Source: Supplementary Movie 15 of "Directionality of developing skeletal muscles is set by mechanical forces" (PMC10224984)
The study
The authors ask how developing muscle cells acquire their orientation, using zebrafish and mouse embryos and cultured C2C12 mouse muscle precursor cells, and test what cartilage, attachment points and mechanical forces do in it.

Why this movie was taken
It belongs to the cell culture tests, where stretch can be applied without the rest of the embryo. C2C12 cells were seeded on laminin-coated elastic PDMS membranes and transfected with GFP to highlight cells (white; GFP fills the cell and shows its outline). They were then switched to differentiation medium (low horse serum plus insulin). Left panel: non-stretch control. Right panel: membrane stretched by 20% as soon as differentiation was induced; the red double-headed arrow (vertical) is taken to mark the stretch axis. Live imaging with a 10x objective, images every 15 min; neighbouring fields are stitched, so straight seams in the background are not biological. No clock or scale bar is visible in the frames supplied; 201 frames would be about 50 h if each frame is one time point (not stated).

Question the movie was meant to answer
Do the shape, orientation, movement or division of differentiating C2C12 cells differ between stretched and unstretched membranes, and if so, when and how?

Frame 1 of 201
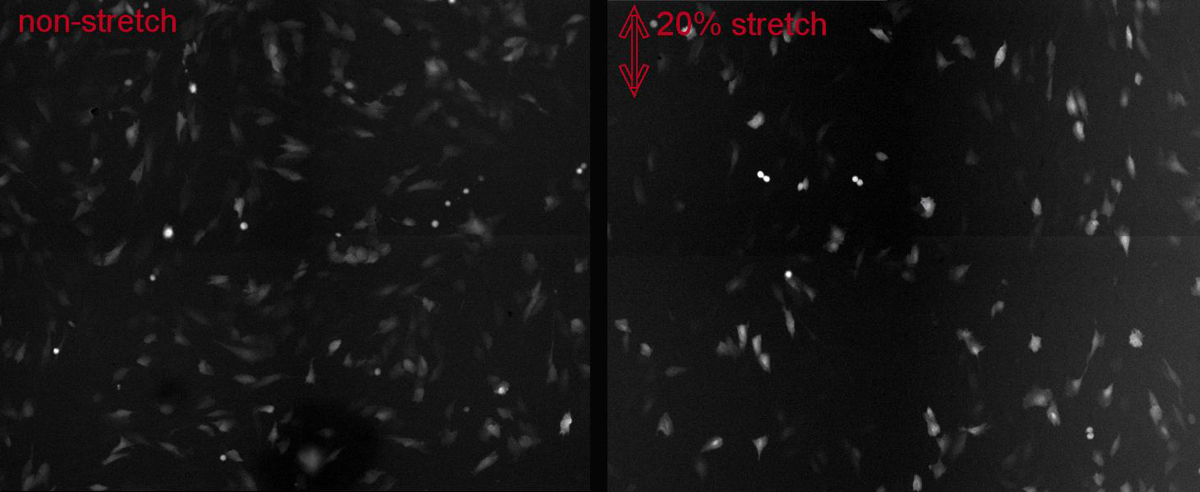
These are C2C12 myoblasts, single-nucleus muscle precursors that grip laminin through integrins, which link the membrane to contractile actin inside the cell. In serum-rich medium they crawl and divide. Low serum with insulin normally pushes them, over a day or more, to leave the cell cycle, elongate, align with neighbours and fuse into myotubes. The experiment asks whether stretching the substrate, pulling on those adhesions along one axis, gives the cells a shared direction, and whether it does so through shape, movement or division. The answer is not given in advance: in U2OS cells, steady stretch aligned cells along the strain on soft collagen gels but in no direction on coated silicone sheets, where cyclic stretch turned them across it (PMC3933569).

At this start, both populations are mostly separate, short spindles or polygons, with no obvious myotubes. Unstretched cells point many ways, with only small local groups sharing an angle. On the stretched membrane, about 70% of the spindles already lie within 30° of the stretch axis, against about a third in the control, which is what chance gives. Passive deformation could supply much of this bias, since a 20% stretch tilts randomly pointing cells toward the strain; a fast active response may add to it, but no view before stretch is shown. Small, bright round cells, some paired under stretch, may be dividing or detaching and dying; one frame cannot tell. GFP shows only transfected cells, so true density, and hence crowding, is unknown.

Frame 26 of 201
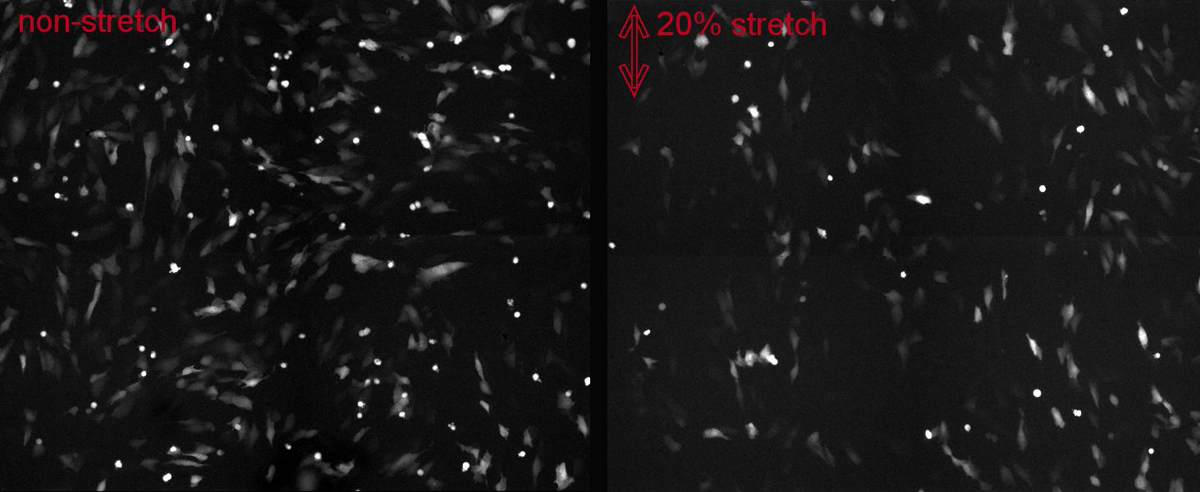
Under stretch, the myoblasts keep their early alignment but have not yet strengthened it: the spindles are about as ordered and as elongated as at the start (length about twice width), while their mean axis has swung from almost on the strain axis to roughly 15–18° off it. Some compact, many-cornered cells did lose side protrusions and draw out, while others still lie oblique. Alignment present from the first frame fits passive deformation by the membrane, which cells then hold by rebuilding actin bundles and adhesions; the swing shows that they are not simply locked to it, although newly GFP-positive cells may also shift the mean. The cells also crawl, about one body length in six hours, mostly lengthwise and in both directions, so the membrane polarises movement as well as shape.

Unstretched cells crawl about as far but with no common direction, and align as local patches, some along the marked axis and others nearly across it, as expected if neighbours guide one another. More GFP-positive cells are visible there, probably from rising reporter expression plus some division. Division continues in both cultures: under stretch, two cells rounded, became doublets at the next frame and respread as pairs early in this interval. Bright rounded cells increase in both, especially the control, where many may be loosely attached or dying. No clear fusion is visible.

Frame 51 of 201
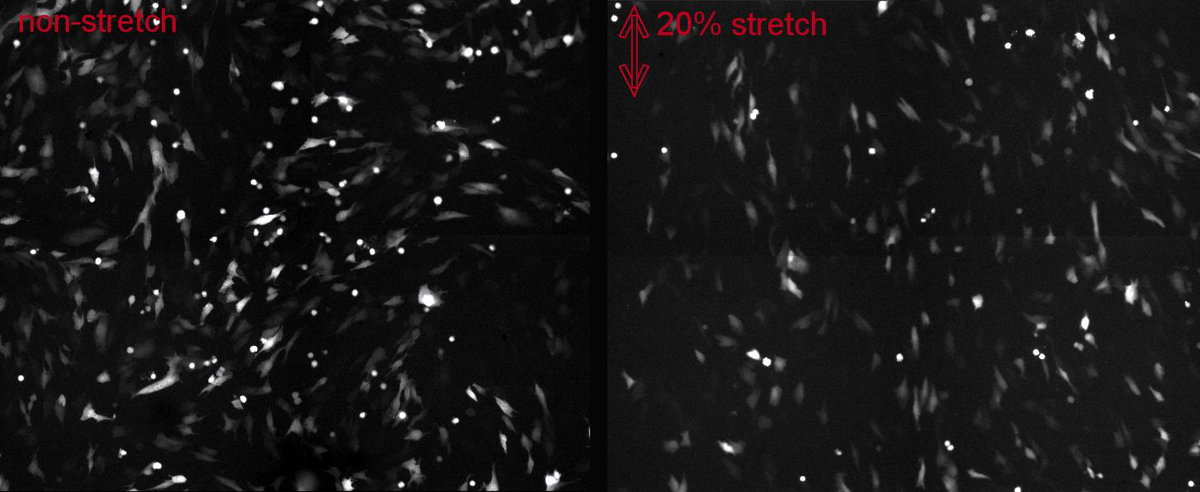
Under stretch, the myoblasts keep and extend a shared bias toward the strain axis. More GFP-positive spindles now lie along it or tilt slightly from it, including newly visible ones, though some remain clearly oblique. The loaded substrate is probably still guiding adhesions and actin bundles, since alignment spreads without mass migration. The response is uneven: one bright cluster stayed elongated across the axis for much of the interval, then shortened into compact bodies.

Unstretched myoblasts stay spindle-shaped but in differently angled patches, so elongation alone does not need stretch; a common direction apparently does. Their axes are also labile: one large cell went from lying crosswise to oblique, then gradually retracted into a bright, compact form.

Several bright round control cells seem to persist in place for many frames, about five hours if each frame is one time point. That is long for mitosis and favours loosely attached or dying cells, though some doublets may still be divisions. No clear fusion is visible.

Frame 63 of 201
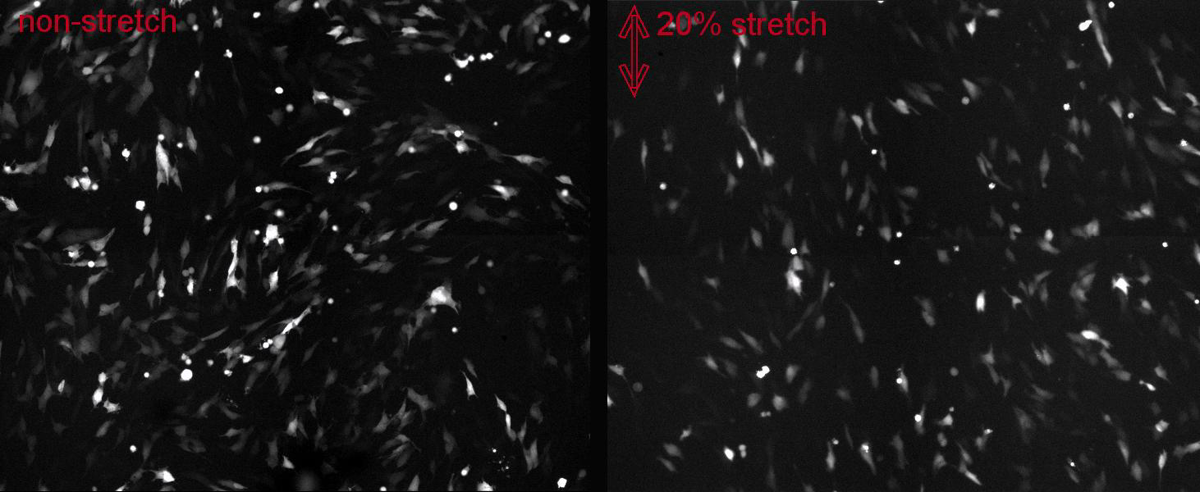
Alignment under stretch remains a bias that cells keep renegotiating, not a locked state. Many myoblasts still lie along or slightly off the strain axis, and a few have drawn out into longer, thinner spindles there. Yet one bright cell toward the lower right left the axis, put out several protrusions and ended nearly crosswise, and a small upper group is also strongly oblique. Adhesions are probably still turning over, with neighbours or contractility sometimes outweighing the substrate cue.

Unstretched myoblasts are organising into broader curved streams, with orientation changing gradually from patch to patch, as expected from contact guidance. An irregular central group became a long spindle, but overlapping cells could look the same, so it does not establish fusion. A long chain nearby broke into separate bodies instead. One large oblique cell collapsed abruptly and stayed round without visibly dividing, favouring detachment or death. Fewer bright round cells remain in the control, probably through detachment or respreading.

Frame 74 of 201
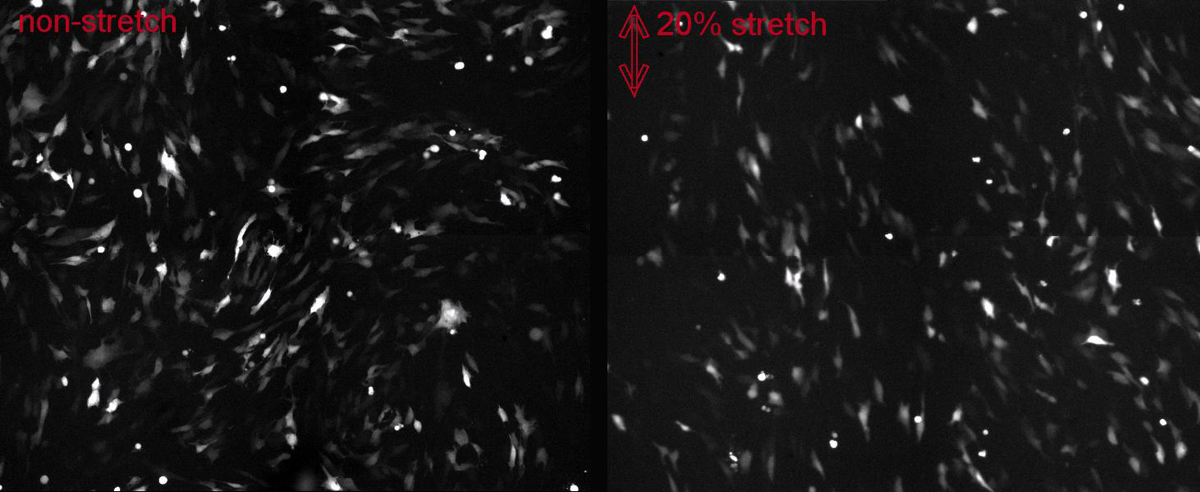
Unstretched myoblasts keep reorganising locally, reshaping within curved streams whose direction still varies. One spindle in the upper central stream rounded up, keeping a thin tail, then was elongated again within a few frames, about an hour if each frame is one time point. That suits mitosis better than the persistent round bodies do, though two daughters are not clearly resolved. A branched cell nearby lost its arms and balled up with fine fibres still attached; these may be the retraction fibres of mitotic rounding, or contractility may be overcoming its adhesions. The long central spindle has parted from the cell at its lower end, which favours contact or overlap over fusion.

Under stretch, a clear division keeps the local axis: a near-axial spindle toward the upper left rounded into a ball, was a doublet stacked along the strain axis one frame later, and respread as a thin end-to-end pair within about five frames. Spindles across the field now share a tilt of about 25° from the strain axis, so the common direction is not the arrow itself. The long upper-right spindle faded as its surroundings lost focus, so this does not show that it lost alignment. The bright crosswise cell is still crosswise. No myotubes are evident.

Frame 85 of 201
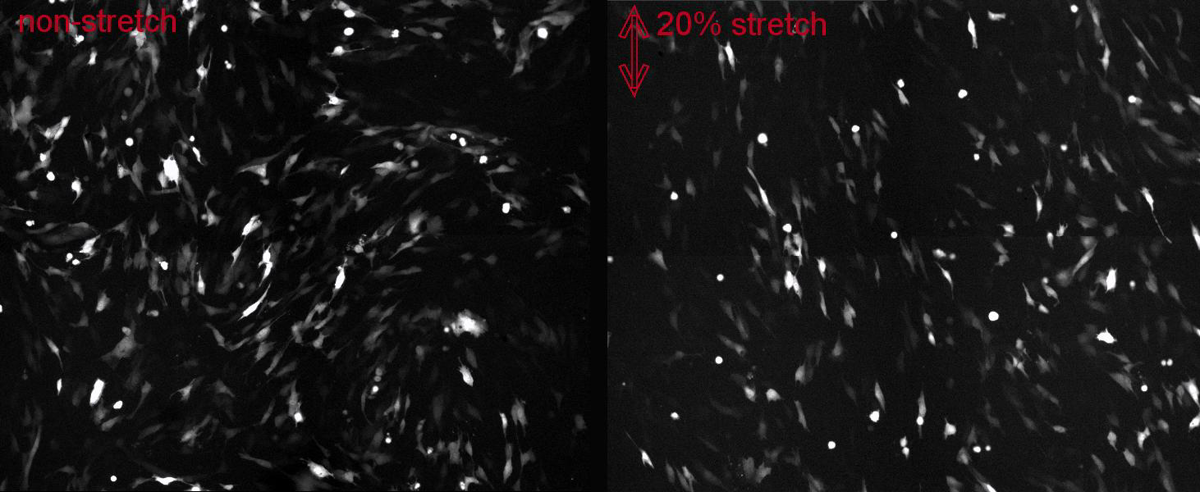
Unstretched myoblasts are still dividing in differentiation medium, so cell-cycle exit is incomplete. In the central stream, one bright compact cell briefly respread, rounded fully, became a tight doublet and then resolved into two elongated cells lying end to end along the local stream, within about six frames (1.5 h if each is one time point). The daughters probably respread along neighbours or surviving adhesion tracks, guided by the fine retraction fibres the cell left as it rounded. Nearby, another cell broke into specks, suggesting apoptosis.

Stretched myoblasts divide as well. Toward the upper right, a cell rounded, was a doublet at the next frame and respread as two thin spindles stacked near the strain axis within about three frames; lower down, another near-axial spindle rounded and split into two bodies along the axis. Division therefore need not erase the shared direction, which stays tilted about 25° from the arrow. The long upper-right spindle is visible again as focus recovers, and refocusing may explain some apparent thinning. The bright crosswise cell has shortened into a compact, many-pointed form without realigning. One more near-axial spindle rounded up, with its fate still open. No fusion is evident.

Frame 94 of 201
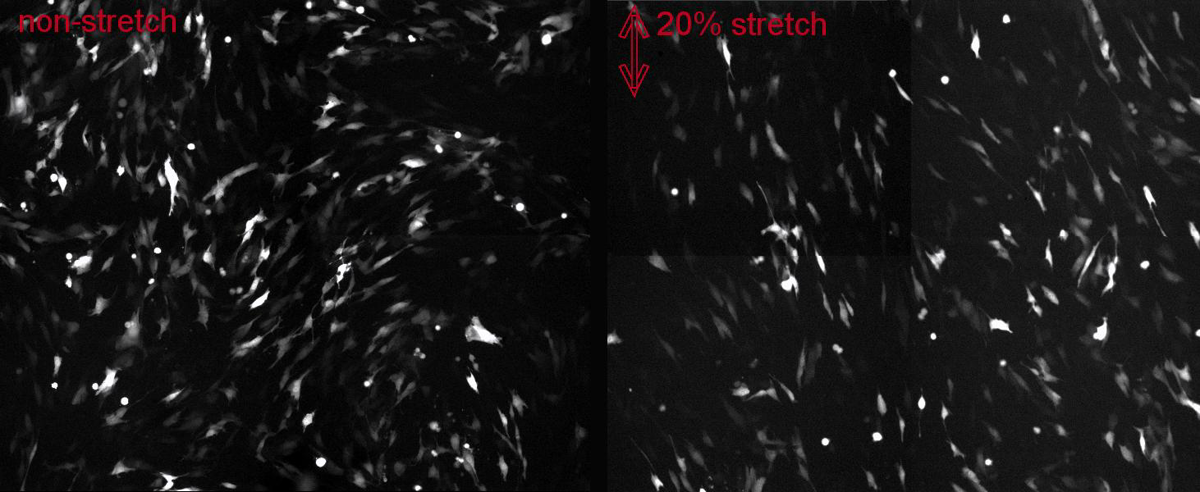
Myoblasts on the stretched membrane are also still dividing, and division offers a way to inherit or lose alignment. Toward the upper left, one round cell became a doublet stacked along the strain axis, then respread as dim, near-axial spindles within about six frames (1.5 h if each is one time point). Daughters probably reuse the aligned adhesion tracks. The rule is not strict: a probable division lower down gave a crosswise pair whose bodies still lie across the axis. One large round cell respread crosswise without visibly dividing, showing that round bodies are not all dying. A bright spindle body slid along its own axis into a neighbouring cluster, trailing a thin process; this shows contact, not fusion.

Unstretched myoblasts keep reshaping in differing directions. One compact cell sent out a long tail while a nearby cell drew into an oblique arc, and several round bodies persisted. Neither population shows clear myotubes. The abrupt dimming of one stretched tile is an imaging change, not GFP loss.

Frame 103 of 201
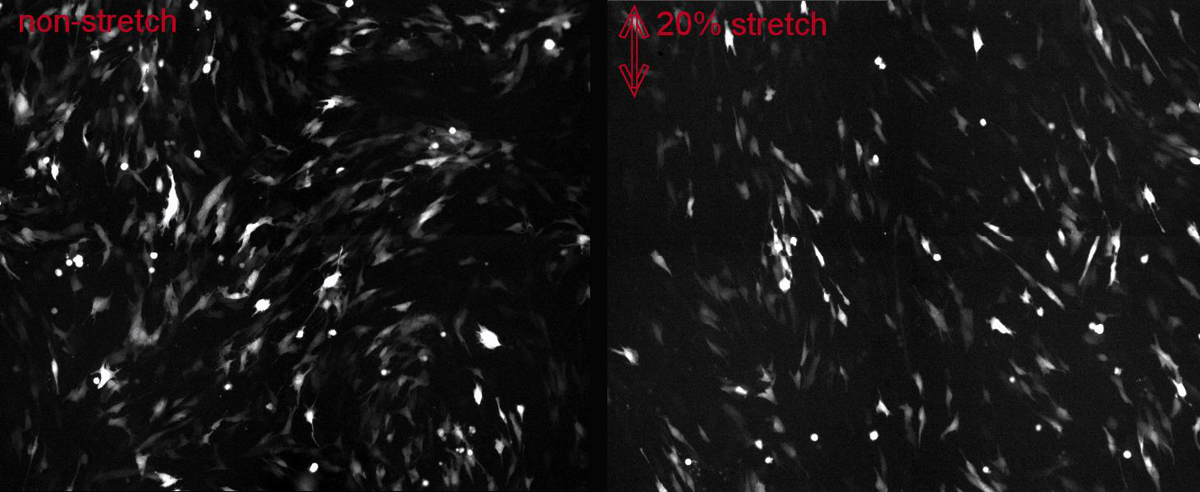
Myoblasts under stretch are growing more alike in direction through many small shape changes rather than one coordinated turn. In the bright central cluster, several touching cells that had pointed different ways rearranged into a narrow column close to the strain axis; their outlines overlap, so no single cell can be said to have turned. Toward the right, several spindles share a clearer oblique tilt, so neighbour guidance may be adding to the substrate cue. The bright crosswise cell failed to realign: it pulled in its points and rounded against a second, smaller bright body, and the unequal pair stayed round for about two hours if each frame is one time point. That is slower than the quick divisions seen nearby and suggests weak attachment or stalled division. Near the upper middle, a short spindle rounded up within about five frames beside a body already round, so the resulting doublet does not prove division.

Unstretched myoblasts keep their curved streams while individual shapes fluctuate. The bright, branched central cell pulled in, then respread with short spikes, while a neighbour drew out a curved tail and another shortened into a polygon. Cells there touch and overlap, but no clear fusion is visible in either culture.

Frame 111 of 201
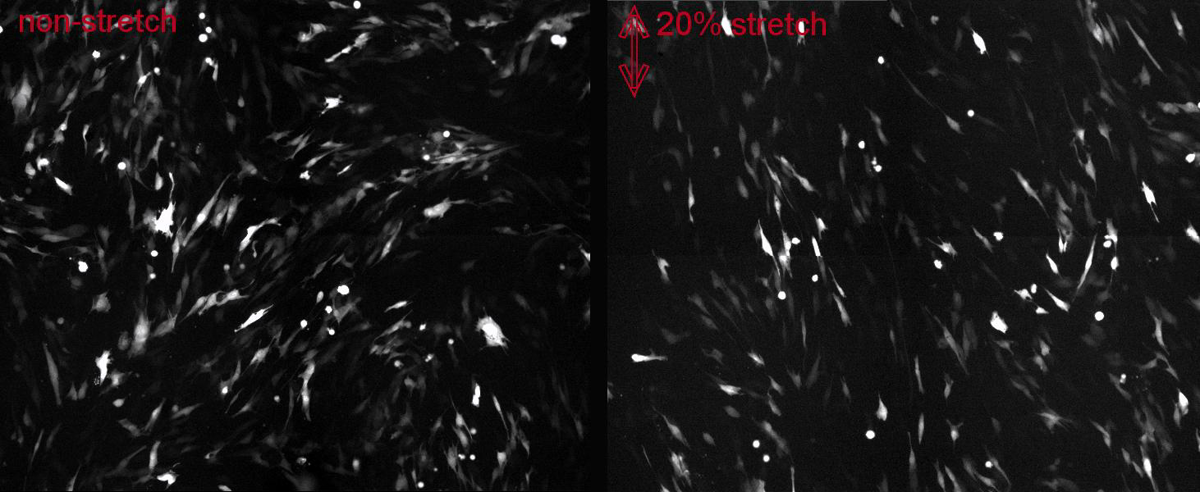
Unstretched myoblasts can align well with their neighbours without stretch, but only within a local stream. A bright polygonal cell in the left-central area narrowed into a spindle along the surrounding oblique stream, and a curved cell chain straightened toward the same angle. Neighbour contacts probably favour adhesions at the two ends. Nearby, a large tailed spindle pulled its body into a spiky mass, so contractility can still undo elongation. The bright branched central cell rounded early and remained round without a resolved division, while a round body farther down broke into specks, suggesting apoptosis.

Under stretch, the tilted bias persists. The bright central column now separates partly into near-axial spindles and round bodies. The round pair left by the crosswise cell became a single smooth ball, with no spread daughters, which favours a detaching or dying cell. An oblique left-hand cell rounded and respread within about six frames, compatible with division, though daughters are unresolved; another below drew out almost crosswise, so the cue still does not bind every cell. Sharper focus late on may exaggerate thinning. No clear fusion is visible.

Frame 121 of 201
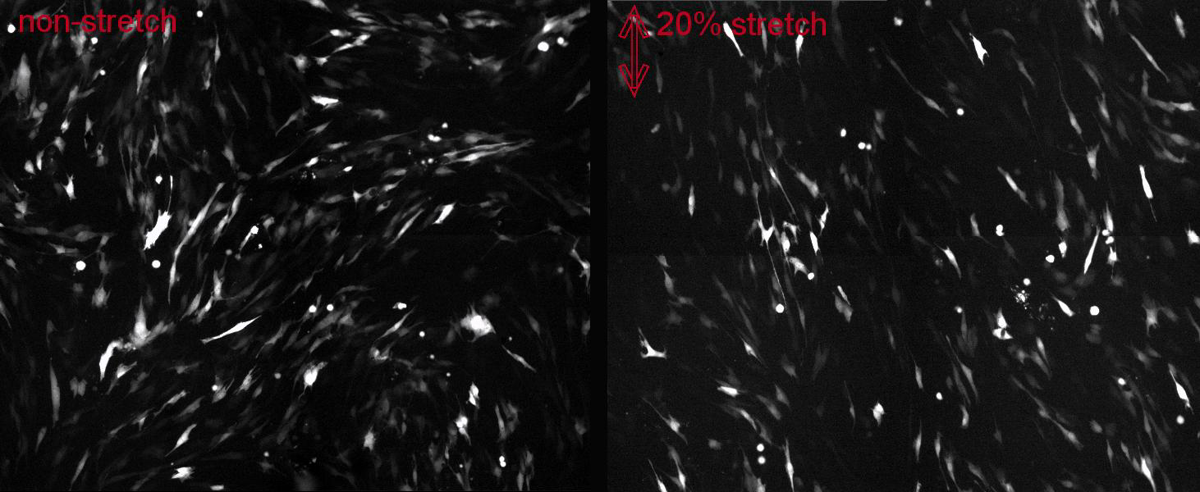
Division and death are remodelling both cultures, while alignment keeps its earlier patterns. In the unstretched central stream, a myoblast rounded, became a doublet at the next view and then gave way to spindle-shaped cells along the local oblique stream, all within about five frames (just over an hour if each is one time point). Its daughters probably respread along neighbours, so division preserves the stream without any stretch cue. Just above, a bright cell broke abruptly into a lasting cloud of specks, favouring apoptosis, and a large round body vanished, probably by detaching.

Under stretch, the near-axial bias holds with its oblique tilt. The lower-left cell I described as crosswise has put out an arm toward the strain axis while keeping its crosswise ends, so it is competing between directions rather than realigned. Central cells now carry long, thin near-axial processes. A right-hand cluster also shed specks, so death is not confined to the control. No clear fusion is visible.

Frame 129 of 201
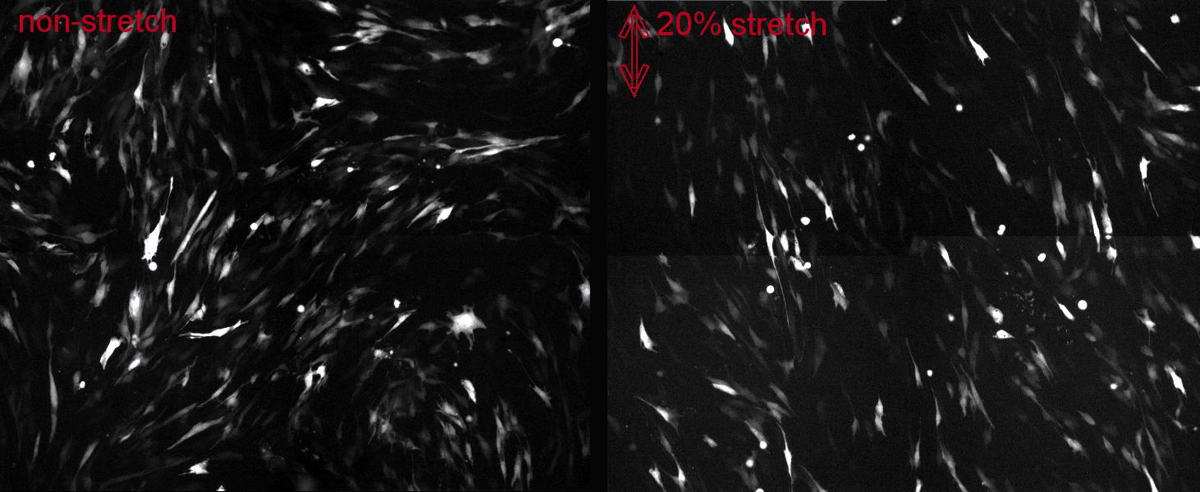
Unstretched myoblasts have begun to fuse. In the lower central stream, a bright oblique spindle became broader, with new side arms, within one frame at frame 127 (about 31 h if each frame is one time point). Its peak GFP fell by about a fifth while the total stayed nearly constant, as expected when cytoplasm spreads into a GFP-poor neighbour through an opened membrane; plain overlap would not dilute the signal. Elsewhere cells still shape themselves singly: a bright oblique spindle grew a long, thin trailing process and swung nearly crosswise, then partly pulled it back. An apparently continuous long cell parted into a straight rod and a separate lower spindle, so it was probably two touching cells. One round body vanished, probably by detachment or death.

Under stretch, a myoblast that had been competing between two directions has settled close to the strain axis. The lower-left cell lost its crosswise ends within about three frames and drew out along the arm it had already extended, then stayed a narrow, near-axial spindle. Adhesions on the loaded side probably held while those at the crosswise ends let go, so late realignment needs neither division nor long migration. A compact cell lower down also lengthened near the axis, though a crosswise cell at the right edge shows that exceptions remain.

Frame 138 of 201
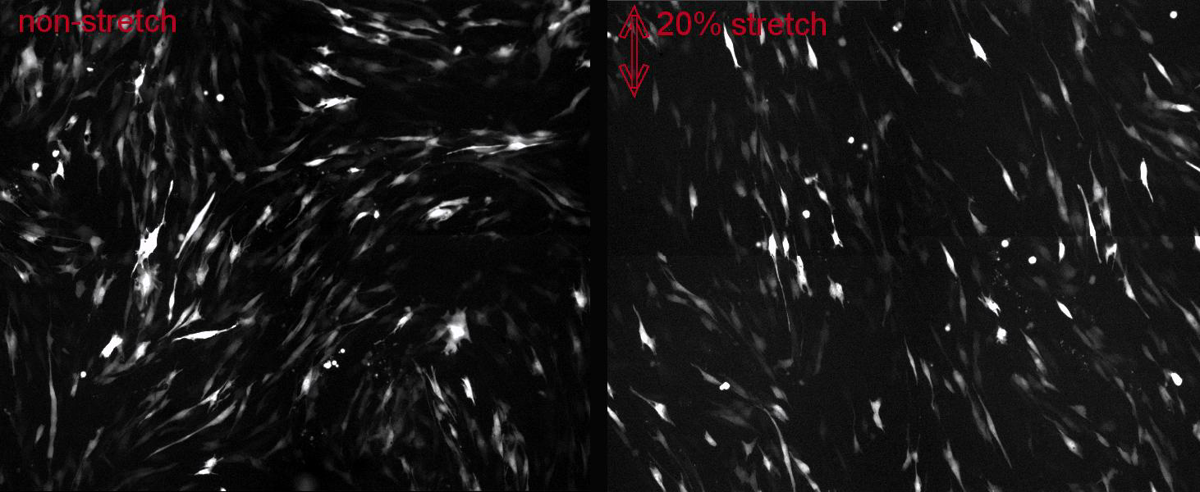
Unstretched myoblasts keep cycling between spread and rounded states, so elongation within a stream remains reversible. A near-axial spindle in the upper central stream shortened over several frames and became a smooth ball by the end, under two hours if each frame is one time point. That pace fits mitotic entry, but no doublet has formed, so detachment is possible. The round body below the large tailed spindle drifted onto the bright cell beneath and stopped being distinct as that cell's outline turned broad and spiky. The round cell probably respread on top or was masked; overlap prevents calling this fusion. The tailed spindle kept its tail throughout.

Under stretch, the tilted axial bias holds: a right-hand spindle now carries a long tapered process close to the axis. In the lower left, an oblique spindle compacted into a doublet-like body within about six frames, a possible division whose daughters have not respread. The upper-right crosswise cell persists. Neither culture shows a definite myotube.

